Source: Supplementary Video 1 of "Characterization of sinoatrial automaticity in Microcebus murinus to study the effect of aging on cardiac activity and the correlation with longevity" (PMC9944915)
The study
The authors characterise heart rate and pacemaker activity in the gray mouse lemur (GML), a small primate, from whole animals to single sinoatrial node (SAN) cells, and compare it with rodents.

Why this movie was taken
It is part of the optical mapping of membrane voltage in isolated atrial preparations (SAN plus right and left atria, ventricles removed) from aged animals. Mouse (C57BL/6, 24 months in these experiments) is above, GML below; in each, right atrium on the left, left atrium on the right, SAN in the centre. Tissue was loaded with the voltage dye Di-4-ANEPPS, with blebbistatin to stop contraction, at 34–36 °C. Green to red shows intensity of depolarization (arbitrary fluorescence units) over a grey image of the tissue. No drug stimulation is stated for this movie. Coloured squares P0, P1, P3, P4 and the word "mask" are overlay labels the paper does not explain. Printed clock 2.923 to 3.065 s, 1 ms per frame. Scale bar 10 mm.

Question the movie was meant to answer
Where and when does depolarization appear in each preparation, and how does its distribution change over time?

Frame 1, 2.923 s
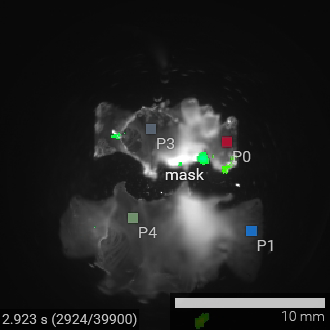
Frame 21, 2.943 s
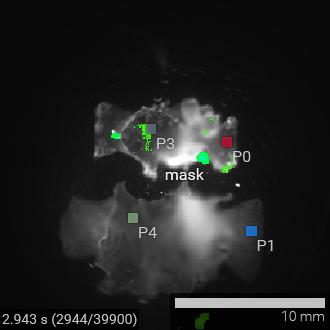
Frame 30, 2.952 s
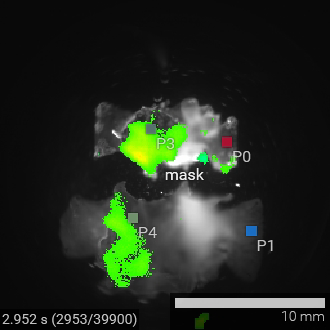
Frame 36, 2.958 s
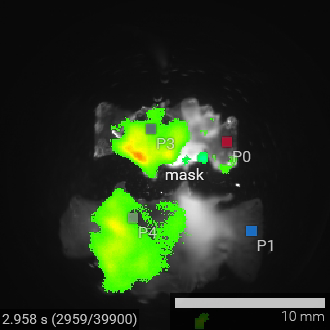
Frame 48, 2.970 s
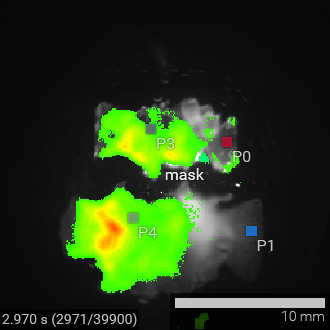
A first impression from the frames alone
Mouse left atrium does not repeat with the node: nearly silent before one beat, still depolarized before the next. Seen: the node fires at about 2.940 s and 3.050 s, with a closely matching early spread. The left atrium does not match. About 17 ms before the first beat it shows only a lower rim; about 17 ms before the second (near frame 111) it is broadly depolarized. At frame 140 it still holds junctional signal and a larger rim, unlike frame 30. Inference: the preceding interval or crossing time differed, or a left atrial beat was weak or missed. Intermittent (Wenckebach-like or 2:1) interatrial conduction behind a regular node would be an aging-relevant defect that right atrial recordings miss.

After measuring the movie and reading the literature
Mouse left atrium may have skipped a beat
In one isolated atrial preparation from an old mouse, the pacemaker side fires two near-identical beats 110 ms apart, but the left atrium is at rest before the first and still depolarized before the second, perhaps because an unseen earlier impulse failed to cross a slow junction.

The missing test comes first: the nodal beat before this movie is not in the file, so no left-atrial beat is seen to be dropped. Everything rests on one phase comparison in one mouse preparation.

That comparison is solid as an observation. The node fires twice, 110 ms apart, and the right atrium repeats closely: over 33 matched frame pairs it differs by a mean of 16 pixels, while the left atrium differs by 717. Of 1059 left-atrial body pixels, 884 are silent through frames 1-21 but depolarized at frame 111. Because the overlay hides values below a threshold, I also followed 33 rim pixels that stay visible: flat before the first beat, falling eleven times more steeply before the second.

The visible impulse takes about 53 ms to reach the left atrium, with about 19 ms lost in one narrow step. At published mouse velocities of 46 cm/s, or 34 cm/s with Bachmann's bundle cut, the roughly 5 mm path should take about 12-16 ms. With so slow a crossing, left-atrial repolarization overlaps the next nodal cycle, so an equally conducted previous beat should have left frame 1 looking like frame 111. Sliding the measured beat 20 ms earlier still predicts 335 left-atrial pixels, against 61 observed.

Fig. 3B shows this pair of preparations and Fig. 3C a mouse node beating about every 109 ms, probably the same recording. If so, a long previous cycle is unlikely, and a missed left-atrial beat is the simplest reading, about 55%. A much faster previous crossing (20%) or a shorter, weaker left-atrial response (12%) remain.

Some measurements cut against a clean story. The left atrium shows a small early signal before its upstroke (383 of 1059 pixels at frame 54), and it never returns to its frame-1 level before the file ends; drift or motion may contribute. The second impulse is cut off before it reaches the slow step, so 2:1 and Wenckebach patterns cannot be separated.

The cause is untested. There is no young control, and the Methods describe cutting the coronary sinus and removing the atrioventricular node, which may injure crossing routes; the aging claim is unsupported. The paper's mapping results and Fig. 3 give no left-atrial timing. The nearest known case is a patient with surgical damage whose left atrium went from delay to Wenckebach to dissociation with faster pacing. What is left as new is at most an unpaced example in one old mouse preparation.

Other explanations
1) Previous impulse crossed faster (variable delay, 1:1): about 20%. With an unchanged LA beat it must have been over 20 ms faster (under about 33 ms instead of 53); even 32 ms earlier predicts 442 LA pixels vs 61 observed, but predictions beyond 20 ms overlap the second right-atrial beat and are weak.
2) Previous LA action potential shorter or weaker (alternans): about 12%. Assumed unchanged above and not testable with 1 LA beat; combined with rival 1, smaller changes would do.
3) Long preceding nodal cycle: about 7%. The right atrium is silent at frame 1 either way; Fig. 3C argues against it only if it is the same recording and stretch.
4) Display, drift, filter or motion: about 6%. A fixed reference or time-invariant filter cannot make equal phases of a periodic signal differ; the right atrium matches; uncensored rim pixels differ in slope. Against this dismissal: those are only 33 edge pixels, where motion is most likely, and the residual LA signal at frames 131-143 may be drift or motion.
The first reader's 'aging-relevant defect' is unsupported: n=1, no young control, and dissection is an alternative cause.

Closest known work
Nearest: PMC13379333 (opened): one patient with surgical and ablation damage to interatrial routes; faster pacing took left-atrial activation from delay to Wenckebach to dissociation. Same kind of failure; differs in being human, paced and followed over many beats.
PMC13314122 (opened): mouse atrial optical mapping, 46 cm/s with connections kept and 34 cm/s after Bachmann's bundle was cut, delay only in the LA. Same tissue and method; no dropped beats in the passages read.
PMC4338407 (opened): intermittent interatrial block on patient ECGs, sometimes on alternate beats; no LA mapping.
PMC6698704 (opened): mouse SAN plus atria mapping protocol; no LA block in the passages read.
PMC9878276 (opening of abstract only): human mapping of advanced interatrial block.
Left as new: only a possible spontaneous, unpaced example in one old-mouse preparation. Searches covered open PubMed Central titles and abstracts only.

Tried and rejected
Duplicate or spliced frames: none identical. Wrong phase matching: lag 110 best. Uniform drift or threshold as the main cause: rejected by rim slopes and the matched right atrium, with the caveats above. Faster previous crossing by up to 20 ms with an unchanged LA beat: rejected by the sliding test. Independent LA focus: the front runs junction, medial LA, lateral LA, so not favoured. My first LA mask excluded pixels coloured early and was circular; replaced by unselected boxes. GML as control: only one cycle in the file, uninformative.

